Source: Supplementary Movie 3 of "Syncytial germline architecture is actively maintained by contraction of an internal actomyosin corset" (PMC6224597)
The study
The authors examine the syncytial germline of living adult C. elegans hermaphrodites, where germ cells sit around a shared central cytoplasm (the rachis) and open into it through rachis bridges. They use laser cuts, RNAi, mutants, drugs and modelling to ask what actin and myosin do in its organisation.

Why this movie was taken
It is a laser-cutting test at the rachis surface. Left panel: control; right panel: nmy-2(RNAi), depleted of non-muscle myosin II. Green is GFP::ANI-2 (anillin-2, used as the rachis marker and enriched around the rachis bridges); magenta is mCherry::PH (plasma membrane). A line of about 9 µm was cut with a pulsed ultraviolet laser (3–4 s) along the distal-to-proximal axis of the gonad. Worms were immobilised with levamisole. Confocal images, 1 frame per second; printed clock 0 to 49 s; scale bar 5 µm. The methods mention 5 s of imaging before cutting; whether 0 s is before or just after the cut is not stated.

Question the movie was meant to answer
What happens around a laser cut in the rachis surface, and does it differ between control and nmy-2(RNAi) germlines?

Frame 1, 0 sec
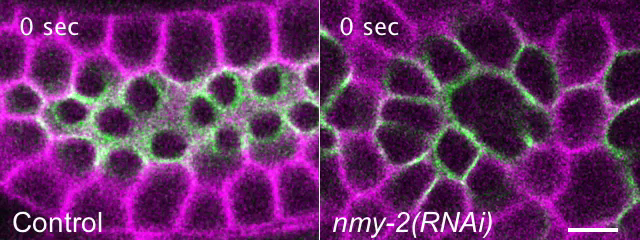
In the C. elegans germline, germ cells sit around a shared cytoplasmic core, the rachis, and each opens into it through a rachis bridge that lets material pass between the cell and the core. The rachis surface is a membrane sheet perforated by these bridges. An actin cortex lies beneath such membranes, and non-muscle myosin II (NMY-2) can pull on it. The laser cut asks whether this sheet is under tension: if it is, severing it should make its edges and neighbouring bridges spring apart, and losing myosin should weaken that recoil.

In the control, the sheet is continuous. Anillin-2 and the membrane marker fill the surface between compact, rounded bridges roughly 3 µm across, which anillin-2 rims, while germ cells bounded mainly by membrane marker flank it on both sides. In the myosin-depleted germline, the openings are wider and more angular, separated by thin anillin-2-rich partitions, and one spans roughly 7–9 µm. Myosin loss has probably let bridges widen at the expense of the sheet; the largest may be merged openings or a deeper view into the rachis, since a single optical plane cannot tell. The architecture therefore differs already, which will complicate comparing recoil. Neither side shows an unambiguous wound, so whether the cut has been made remains open.

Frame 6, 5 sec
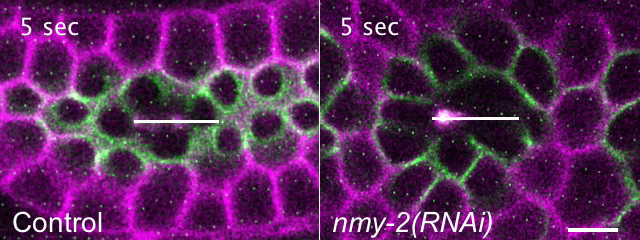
The rachis surface is now being severed. The sheet and bridges held steady through 3 s, so the clock starts before the cut. In the control the damage advances along the marked line: at 4 s anillin-2 and membrane signal is lost over one half, and by 5 s over most of the line, while the sheet and bridges at the far end are still partly intact. The gap already reaches neighbouring bridges, whose rims facing the cut fade or break. Laser bleaching could darken the sheet in the same way, so movement is the better sign of tension: one flank of the gap and the germ cell behind it have shifted outward by about 0.2-0.3 µm, so recoil is probably starting. The other flank and the more distant bridges have barely moved.

In the myosin-depleted germline, much of the line crosses an existing opening and only one end meets partitions. There, anillin-2-rich walls fade and the diamond-shaped opening loses its apex, while an intense membrane-marker spot grows, probably local laser damage or gathered membrane. Walls a few micrometres from the line dim as well, without clear outward movement, as bleaching would do. Less sheet was available to cut here, so the two wounds are not equivalent. The 3-4 s pulse is probably still running.

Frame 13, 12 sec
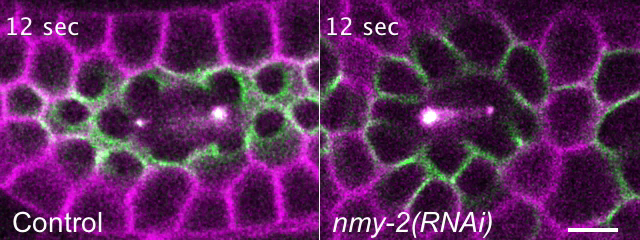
The control rachis surface is retracting from the cut, as a cortex under tension should. The cut reaches its far end at about 6 s, leaving one opening roughly 7 µm wide and 14 µm long, including the bridges that now open into it. The flanks move most: between 3 and 8 s the two margins separate by about 1 µm, then by only 0.2-0.3 µm more by 12 s, the slowing expected as stored tension relaxes. The flanking germ cells are carried outward too, by about 0.5 µm on one side. The length is due mainly to bridges losing their inner rims, because the bridges beyond each end shift by 0.4 µm or less.

The myosin-depleted germline also loses partitions, over a band about as wide, so its central opening merges with neighbouring ones. What remains hardly recoils: from 7 s the whole tissue drifts by nearly 1 µm, and relative to it the nearest surviving vertices have moved apart by no more than about 0.2 µm each. Loss of signal is therefore largely removal or bleaching by the laser, and displacement is what reports tension. Its near absence fits lost myosin-driven tension, but the cut severed little sheet here, so the test is weak.

Bright spots near both cut ends in both genotypes are probably laser damage or gathered membrane, and not a myosin-dependent response.

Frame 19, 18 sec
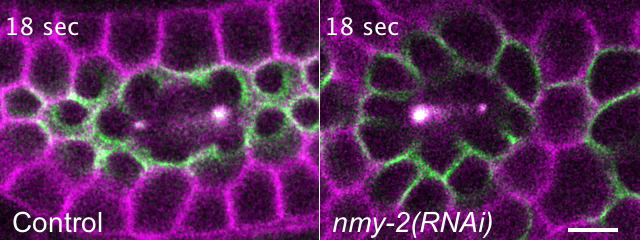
The control rachis surface has finished its fast recoil and now yields slowly. From 12 to 18 s its anillin-2-lined margins move apart by another 0.3 µm or so, to about 7.5 µm, while the wound keeps its length of about 14 µm. Tension at the edge is therefore probably not quite balanced, and the surrounding sheet and flanking germ cells may still be creeping under it. The margin shows no thickening anillin-2 ring and no closure about 10 s after the cut. This is weak evidence about repair, because germline GFP::ANI-2 does not recover after photobleaching in other work (PMC6467243), so it may be too stably bound to be recruited.

In the myosin-depleted germline, partitions and both bright spots shift together by roughly 0.8-1 µm, with angles mostly preserved. This looks like whole-tissue drift rather than recoil from the cut. The central space is broad here too, with partitions ending freely in it, so wound size alone cannot separate the genotypes. The early edge movement is more informative. The membrane-marker streak between the spots fades, probably as labelled material disperses or leaves the optical plane.

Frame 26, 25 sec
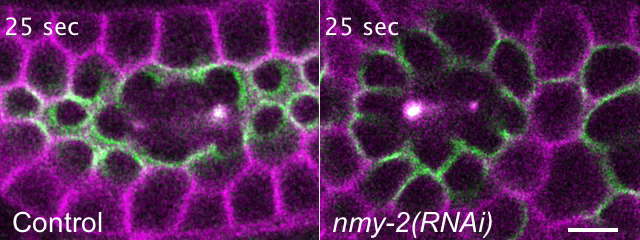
The control rachis surface keeps its ragged, anillin-2-lined wound open and is still yielding very slowly. Between 18 and 25 s the wound stays about 14 µm long and widens by only 0.1-0.3 µm, while neighbouring bridges hold their shape. Little net force is left to move the edge, and none of the movement is inward. Anillin-2 does not gather into a tighter ring, so repair is still not visible about 20 s after cutting. In other wounded cells, contractile rings often take tens of seconds to minutes to form, so this does not show that repair is absent.

The smaller bright spot in the control wound gradually fades while the larger persists, probably because its material disperses or leaves the focal plane.

In the myosin-depleted germline, spots and nearby partitions drift together by another 0.7 µm or so, largely in one step at 22-25 s. The spot separation and partition angles barely change, supporting whole-tissue movement. This late, slow phase in both genotypes says little about their initial tension.

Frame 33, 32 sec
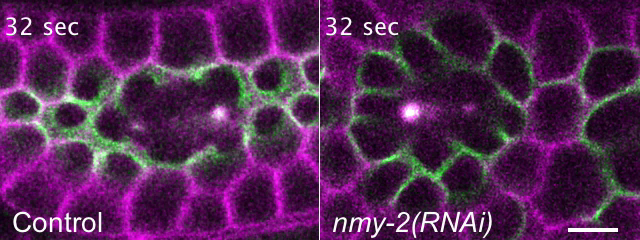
The control rachis surface stays close to its post-cut balance. About 25 s after cutting, the wound is still roughly 14 µm long and has widened by only another 0.1-0.2 µm, and its anillin-2-lined margin keeps the same ragged shape, including the partition that ends freely in the opening. Intact bridges beside the wound stay open and rounded, so losing one stretch of sheet has not made its neighbours collapse or merge. Their rims and the remaining sheet probably carry the load locally. Anillin-2 still forms no tightening ring, so repair is not visible.

In the myosin-depleted germline, partitions keep their angular arrangement and the drift slows to about 0.2-0.3 µm, too little to read as a response to the cut. The weaker bright spot fades into a faint smear while the stronger one persists. The control's weaker spot had also dimmed, which fits passive dispersal, bleaching or loss from focus, with no need for myosin. This slow phase adds nothing about how the genotypes differed in tension before the cut.

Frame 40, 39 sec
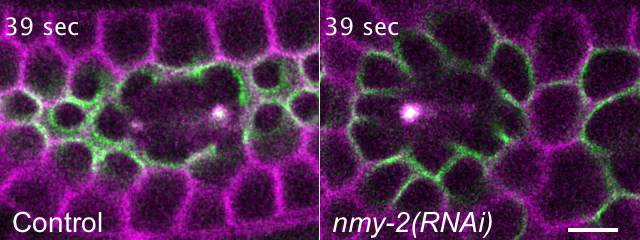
The control rachis surface is almost settled roughly 32 s after the cut. The wound still spans about 14 µm, its width grows by only about 0.1 µm over this interval, and the bridges beside it stay open and rounded, so the remaining sheet and bridge rims still hold the surrounding architecture. Anillin-2 does not build up around the wound. The partition that ends freely in the opening has not reconnected, leaving a gap of about 3 µm to the neighbouring margin. A closing purse string would need a linked contractile edge, and none is visible in this plane, although actin and myosin are unlabelled.

In the myosin-depleted germline, drift nearly stops, at about 0.1 µm, and the partitions keep their angles and free ends. This quiet state shows neither delayed recoil nor closure. Because neither genotype closes, the lack of closure cannot be attributed to myosin loss.

The control's weaker spot remains faintly visible, and the brighter spots persist in both germlines.

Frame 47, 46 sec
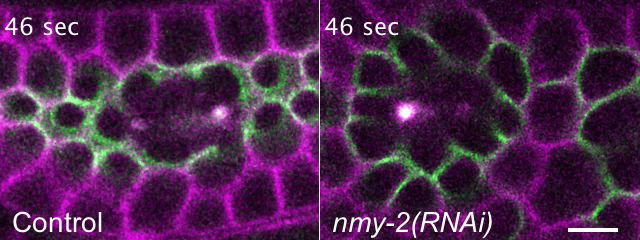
The control rachis surface keeps its wound open about 39 s after the cut. The wound remains about 14 µm long, the free-ended partition has not reconnected, and anillin-2 has not gathered along the margin. Neighbouring bridges keep their rounded openings. The margins separate by a further 0.1-0.2 µm, so the surviving sheet is at most still creeping very slowly under whatever load it carries.

The myosin-depleted germline moves again: between 42 and 44 s its bright spot and the partitions, including ones well away from the cut, shift together by roughly 0.5 µm, then slip back by 0.1-0.2 µm by 46 s. Partition angles and free ends are preserved and the movement partly reverses, so this is movement of the whole gonad, probably from a small body-wall or gonadal sheath contraction despite levamisole, and not delayed recoil. Neither germline shows repair on this timescale, and the evidence about tension still rests mainly on the first few seconds after cutting.

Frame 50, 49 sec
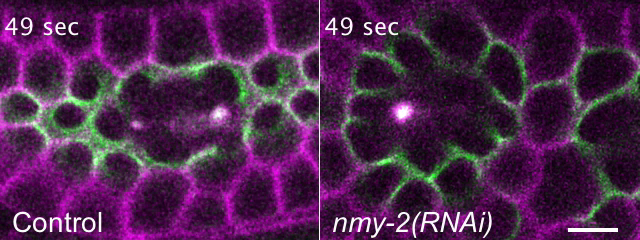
The control rachis surface ends the movie with its wound open and almost still. The opening is about 14 µm long, longer than the roughly 9 µm cut because it includes the bridges opened at its ends, and about 8 µm wide, nearly 1 µm wider than at 12 s. Its free-ended partition remains unattached, its anillin-2-lined margin does not tighten, and the bridges beside it stay open. The weaker bright spot brightens slightly, so part of its earlier fading was probably a change of focus.

In the myosin-depleted germline, the bright spot, the partitions and germ cells away from the wound shift together by another 0.3-0.4 µm, mostly in the last second, with angles preserved. It still looks like whole-gonad movement.

Overall, the control's fast, slowing retraction supports a rachis surface under tension, and the lack of clear recoil after NMY-2 depletion fits myosin generating it. This pair alone cannot prove that, because the depleted germline offered little sheet to cut. Neither wound closes within about 42 s, so slower repair remains untested.

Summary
The rachis surface of the *C. elegans* germline is a membrane sheet perforated by bridges to the germ cells, and its cortex probably carries tension through actin and myosin II. Before the cut (0-3 s), the control sheet is continuous between compact bridges rimmed by anillin-2. The NMY-2-depleted germline instead has wide, angular openings separated by thin anillin-2-rich partitions. Cutting runs along the line from 4 to 6 s. In the control, the flanks of the cut move apart by about 1 µm by 8 s, the adjacent bridges lose their inner rims and join the wound, and the opening becomes about 14 µm long and 7 µm wide by 12 s. It then widens ever more slowly, by nearly 1 µm more by 49 s. In the depleted germline, walls around the central opening are lost, leaving free-ended partitions that move little relative to the tissue. The whole tissue drifts from about 7 s, in steps, by about 3 µm. Neither wound visibly closes.

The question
Partly answered. In the control, the sheet retracts sideways from the cut and displaces the flanking germ cells outward, fast at first (3-8 s) and then slowly. This supports a surface under tension. The gap's length beyond the 9 µm line is weaker evidence, because it comes mainly from bridges losing their rims to the laser. The depleted germline loses partitions over a similar band, yet the nearest surviving vertices move apart by no more than about 0.2 µm each, consistent with myosin producing the tension. Elsewhere, germlines with about twice the myosin recoil faster from the same kind of cut (PMC10112912). However, the depleted germline's central space was already 7-9 µm wide at 0 s, little sheet lay under its cut, and drift obscures small movements. One germline per condition, seen in one plane, cannot establish the difference; initial recoil speeds from many cuts would.

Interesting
First, the control relaxes in two phases: a fast recoil, then creep of the margins and flanking cells for over half a minute. A second control cut from the same study, made across the gonad axis, also keeps widening slowly. The sheet may be viscoelastic, or myosin in the intact sheet may keep pulling. I am fairly sure of the creep, though not of its cause, and a slow tilt of the control gonad by about 2 degrees adds some error; cutting after acute myosin inhibition would test it.

Second, a germ cell flanking the control wound bulges toward the rachis at 0 s but has its rachis-facing side drawn back by about 1 µm and flatter by 12 s. Its base may be pulled outward as the sheet retracts, suggesting that sheet tension helps shape germ cells. My confidence is moderate, because a focal shift could mimic this; fast three-dimensional imaging and cell-volume measurements would help.

Third, NMY-2-depleted partitions retain anillin-2 and remain fairly straight, even with free ends after cutting. They may be stiff, or held by adhesion and pressure between cells without much myosin. This is a guess, and residual NMY-2 is possible; some of the missing walls may also be bleached rather than cut, since germline GFP::ANI-2 does not recover after bleaching (PMC6467243). Cutting single partitions and measuring remaining NMY-2 would test it.

